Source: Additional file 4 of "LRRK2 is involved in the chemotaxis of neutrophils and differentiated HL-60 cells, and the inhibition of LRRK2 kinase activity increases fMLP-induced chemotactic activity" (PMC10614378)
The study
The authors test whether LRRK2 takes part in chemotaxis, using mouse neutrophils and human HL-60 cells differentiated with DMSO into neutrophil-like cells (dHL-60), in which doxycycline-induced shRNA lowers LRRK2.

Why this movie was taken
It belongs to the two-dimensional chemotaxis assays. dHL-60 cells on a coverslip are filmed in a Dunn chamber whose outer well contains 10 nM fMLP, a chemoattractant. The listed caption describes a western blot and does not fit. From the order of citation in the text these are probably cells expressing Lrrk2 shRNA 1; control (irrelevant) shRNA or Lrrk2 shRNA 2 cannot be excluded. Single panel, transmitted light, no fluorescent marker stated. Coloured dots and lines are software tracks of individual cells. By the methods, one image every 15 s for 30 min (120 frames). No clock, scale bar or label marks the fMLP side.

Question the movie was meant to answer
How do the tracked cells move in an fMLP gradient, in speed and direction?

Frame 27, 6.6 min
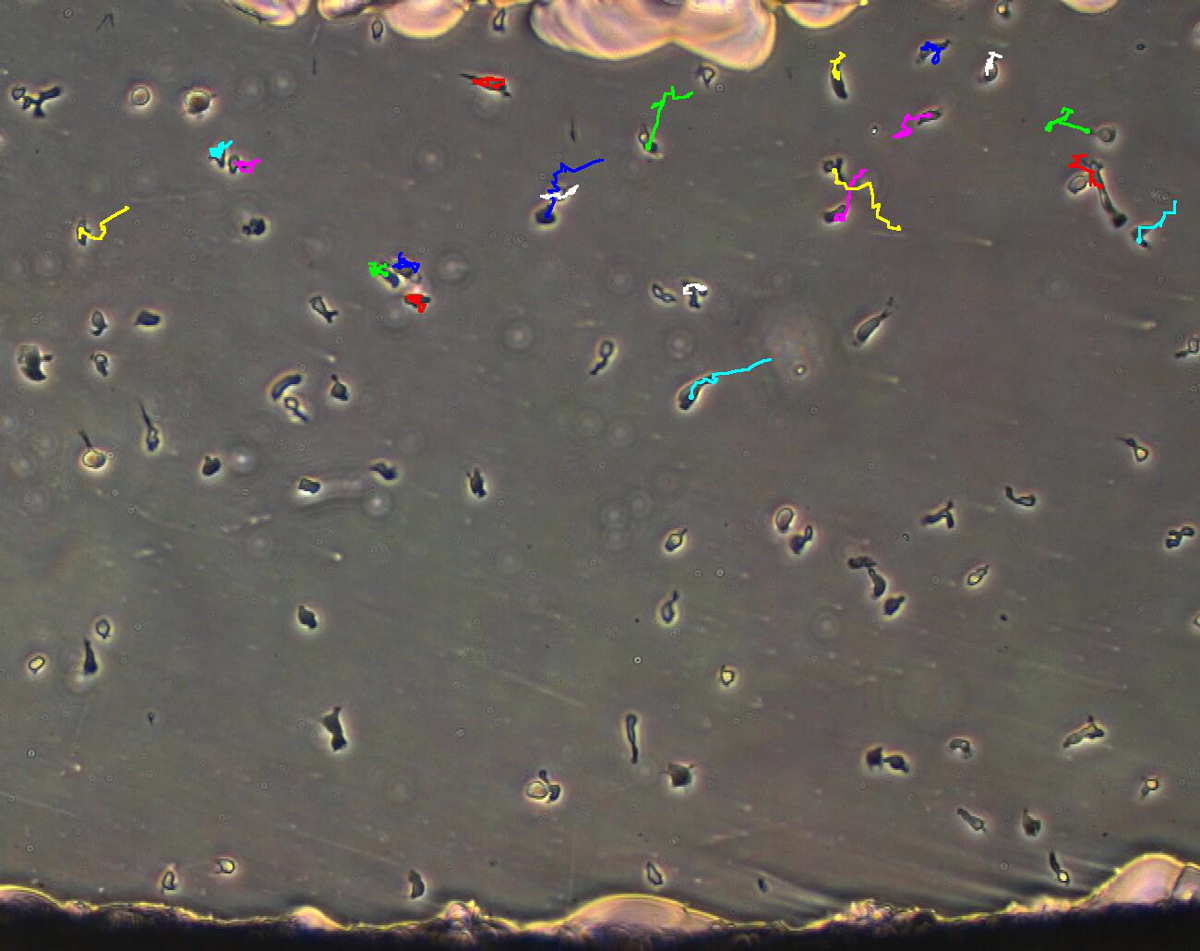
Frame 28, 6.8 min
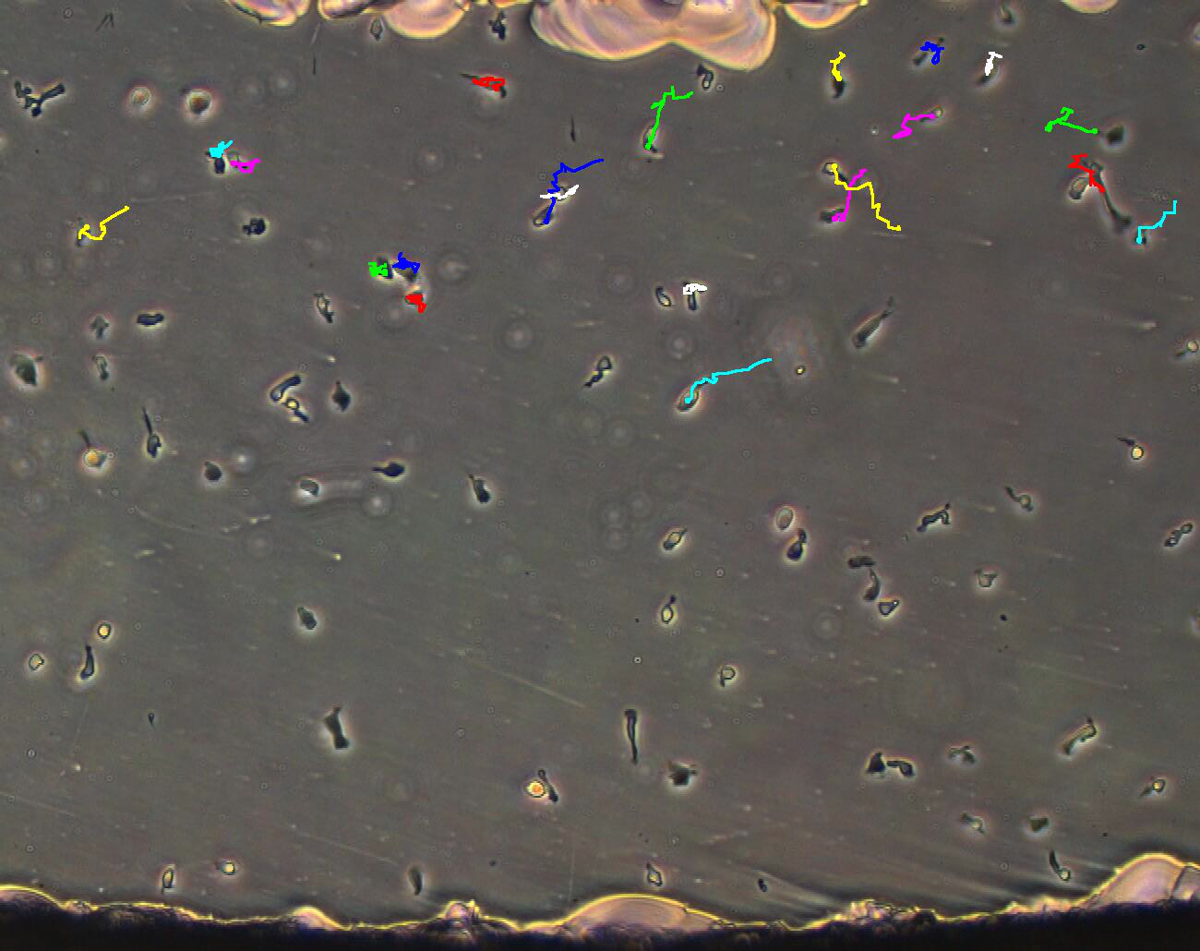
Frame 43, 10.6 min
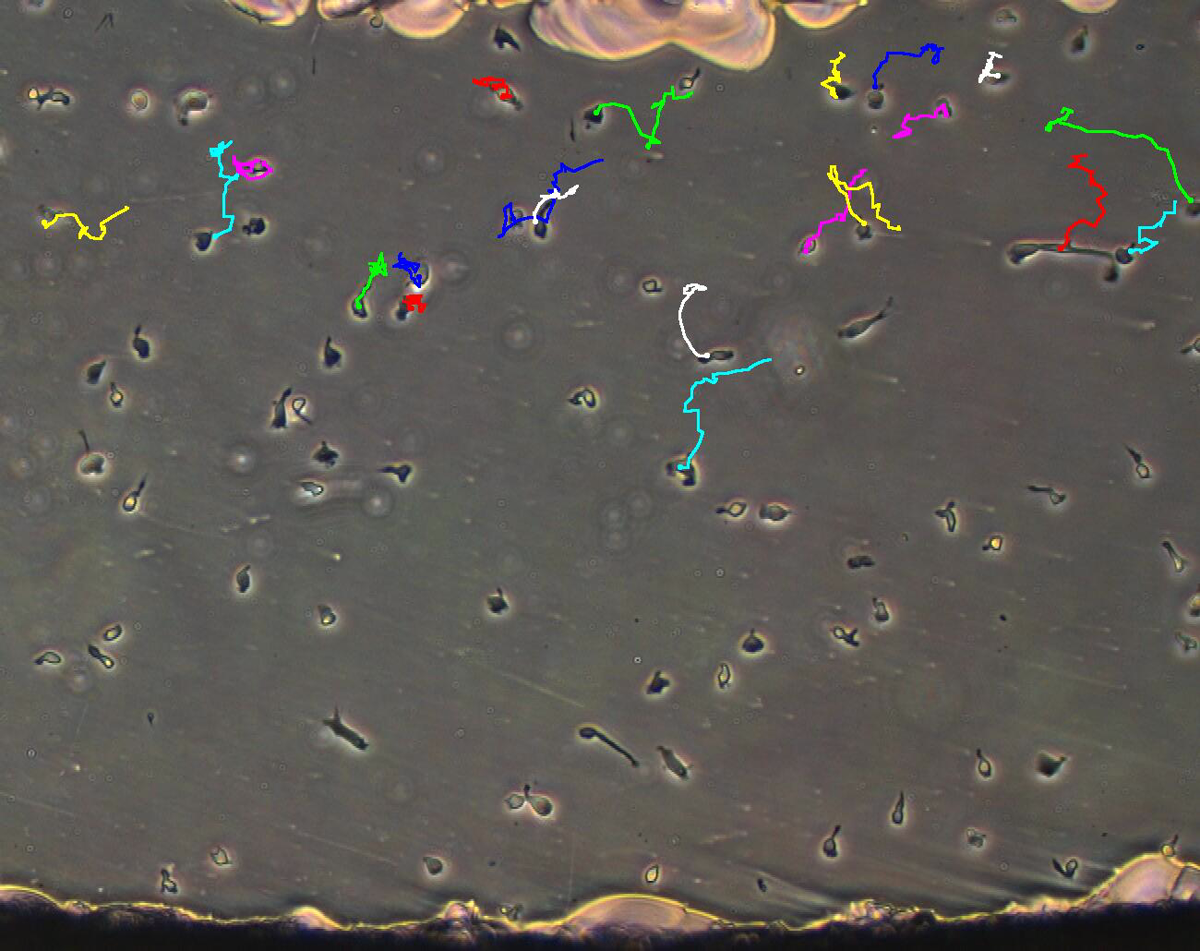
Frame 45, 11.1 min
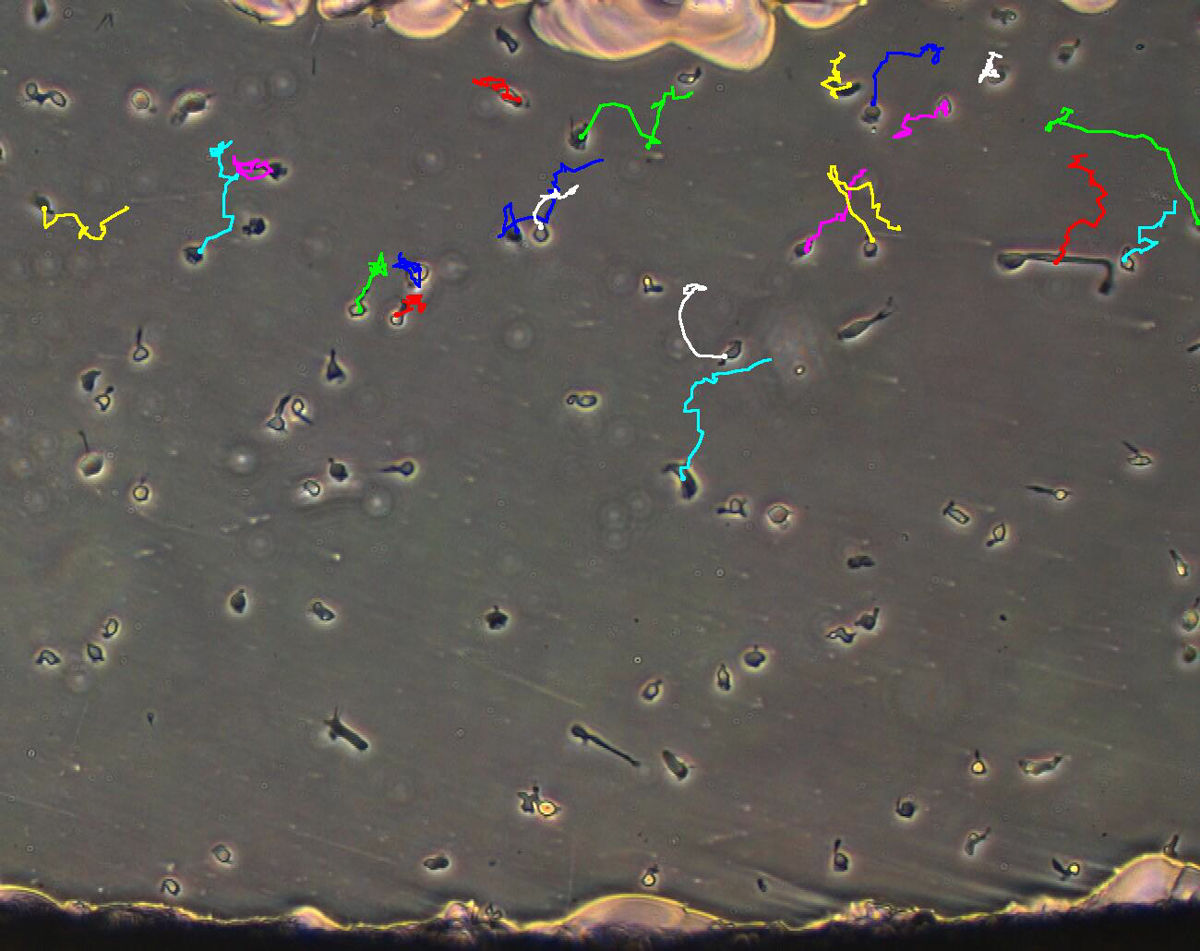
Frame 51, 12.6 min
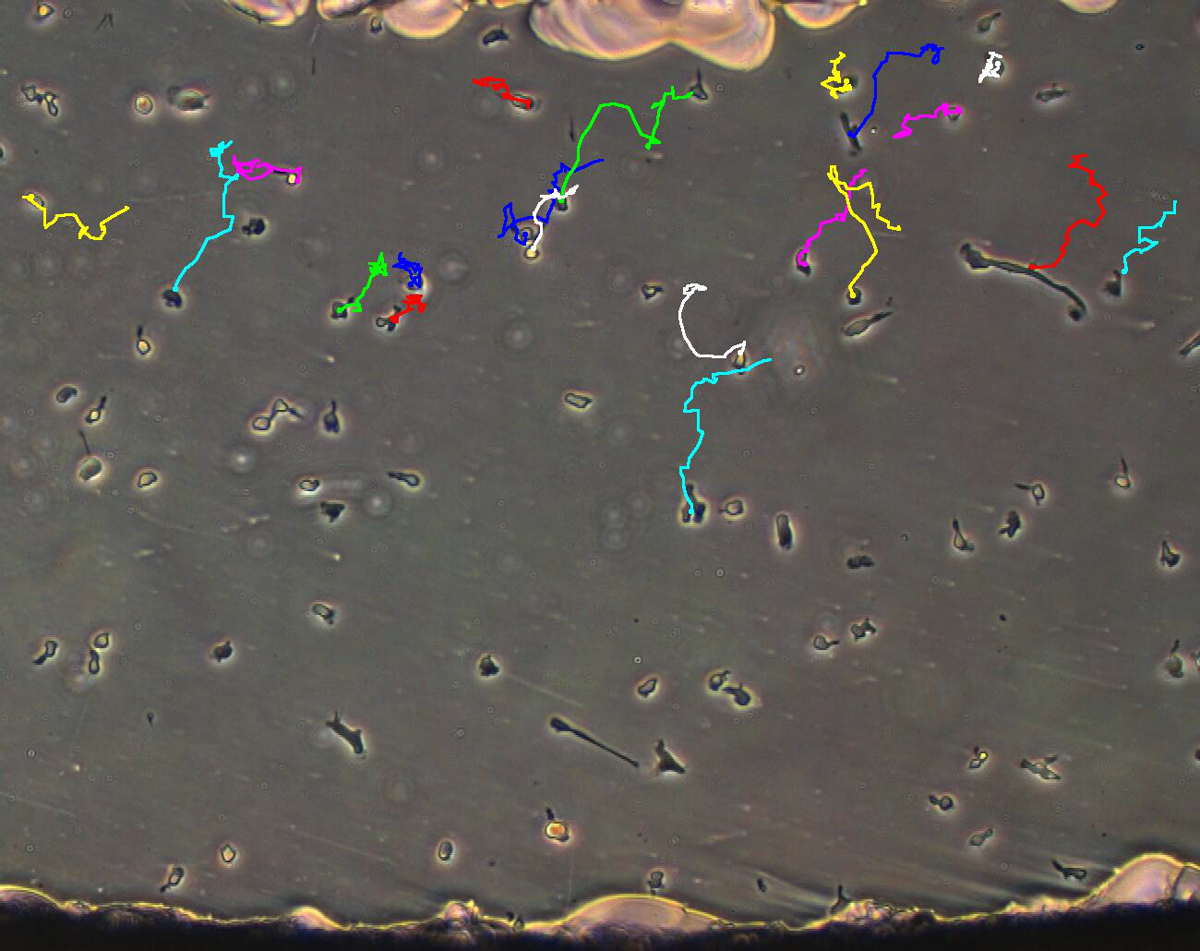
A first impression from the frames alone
Several separate cells switch from jagged shuffling to smooth, sustained travel within a few minutes of each other. Until about 7 min most tracks are short and jagged. Between roughly 7.5 and 10 min the mid-bridge migrator, its follower, a left-group cell, members of the left triplet and right group, and the cell below the pale border all begin smoother runs, mostly toward the dark border. The notes record the same rise in mean shift, from about 0.06 to 0.12-0.2 cell length per minute. These cells are not neighbours, so near-simultaneous onset suggests a field-wide trigger. The fMLP gradient may have become steep enough, adhesion or temperature may have recovered after assembly, or a relayed signal such as LTB4 may have spread. A diffusing front should reach cells nearest its source first. Simultaneous onset would favour a global or thresholded cause.

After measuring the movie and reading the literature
Crawling white cells speed up as filming begins
In this recording the crawling neutrophil-like cells roughly double their average net speed over the first ten minutes or so (30 of 43 cells followed through both periods got faster), and three of four sister recordings show a similar average rise, but a shared switching moment was not demonstrated.

The cause was not tested, and the test for a shared switch came out short of significance. What remains is a rise in speed.

Neutrophil-like cells on the bridge of a Dunn chamber should crawl toward the well with fMLP. The first reader saw several distant cells turn from shuffling to smooth runs at about 7-12 min and suspected a common trigger.

I read the authors' coloured tracks back from the overlay and separately tracked all cells. The 19 usable tracks averaged 9 px net per minute up to 6 min, then 14, 16 and 18 px in the next 2-min bins. Sixteen of 19 were faster than before, and drift toward the dark border rose from 2.7 to 7.8 px/min. In the whole population 1-min displacement rose from 6.5 to 12.3 px, a ratio of 1.89 (CI 1.55-2.36); 30 of 43 cells followed through both periods were faster. Static spots moved only 0.26 px/min.

Eight of 19 tracked cells have upward change points within 6.75-9.75 min. Among the named cells, the left cyan cell, the follower and the green cell below the pale border agree; the mid-bridge cell is weak, and the triplet and right group mostly disagree. Shifting each cell's series in time gives six such coincidences typically and eight or more in about 10% of trials. A freer fit looks tighter, with eight in 2 min, but was not tested against chance. Among automatic long tracks only 5 of 28 onsets fall at 7-12 min. The population curve fits a ramp slightly better than a step or line, with an extra parameter. Population straightness does not change.

Three of four sister movies show an average rise, by 1.33, 1.62 and 1.94; file 3 does not (0.84). The cell counts are less decisive: 13 of 21, 17 of 26, 17 of 22 and 9 of 14. Timing also differs between movies.

The source paper's Figures 2 and 5 plot only whole-run velocity and directionality; I found no passage on a start-up phase. The nearest paper I opened says a Dunn chamber forms a linear gradient within an hour of set-up; another shows that these cells speed up with warming. I infer gradient build-up, warming or settling, but cannot separate them. A fast relayed signal and a shared threshold are not excluded.

So this is a real but probably ordinary early rise in speed in four of the five movies measured, with synchrony unproven. Whether it affects the paper's velocity comparisons was not tested.

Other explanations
1. Sharp shared trigger at about 7-9 min: for, 8 of 19 tracked onsets in 3 min, tracked mean jumps from 9 to 14 px/min, and the freer fit of a check puts 8 within 2 min. Against, p = 0.099 and only 5 of 28 automatic long tracks at 7-12 min. 12%.
2. Relayed signal such as LTB4: not tested with a blocker. No order by starting height in 19 tracks (r = -0.07), but these start only in the upper 40% of the frame, and band onsets are too loose to exclude a fast wave. 3%.
3. Chance fluctuation with selection by eye: rejected for the average rise (ratio CI 1.55-2.36), sufficient for the apparent synchrony.
4. Clicking, drift or focus artefact: two tracking methods agree and static spots barely move; rising sharpness could still bias detection. 5%.
5. Effect of LRRK2 knockdown: unlikely as the only cause, since files 6 and 7 (vehicle, MLi-2) also rise; file 3, probably the control shRNA by citation order, does not rise, which is against dismissing it fully. 5%.

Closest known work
Nearest opened: PMC3001854 (passages): Dunn chamber forms a linear gradient within one hour of set-up. Same: device and settling period; differs: no dHL-60 speed over time.
PMC9054779 (opened, passages): dHL-60 speed rises nearly linearly with temperature. Same cell type and a possible cause; differs: steady temperatures.
Not opened (abstract starts only): PMC4422560, optical gradients with measured speed changes; PMC7804120, dHL-60 swarming and chemotaxis; PMC7781602, relay theory.
Left as new: only the measured early rise in these movies.

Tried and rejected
Needed but not possible here: gradient tracer, uniform fMLP, temperature log, LTB4 receptor blocker, time of assembly. Not completed: synchrony test of the authors' tracks in the other movies (34 gave no output); no calls remain. First detector left ghosts, replaced. Two overlay readers lost heads; the third still loses track 17, and track 7 late. Change-point times depend on the fit (red track 7.2 or 17.5 min). Straightness as marker of the switch: no population change.

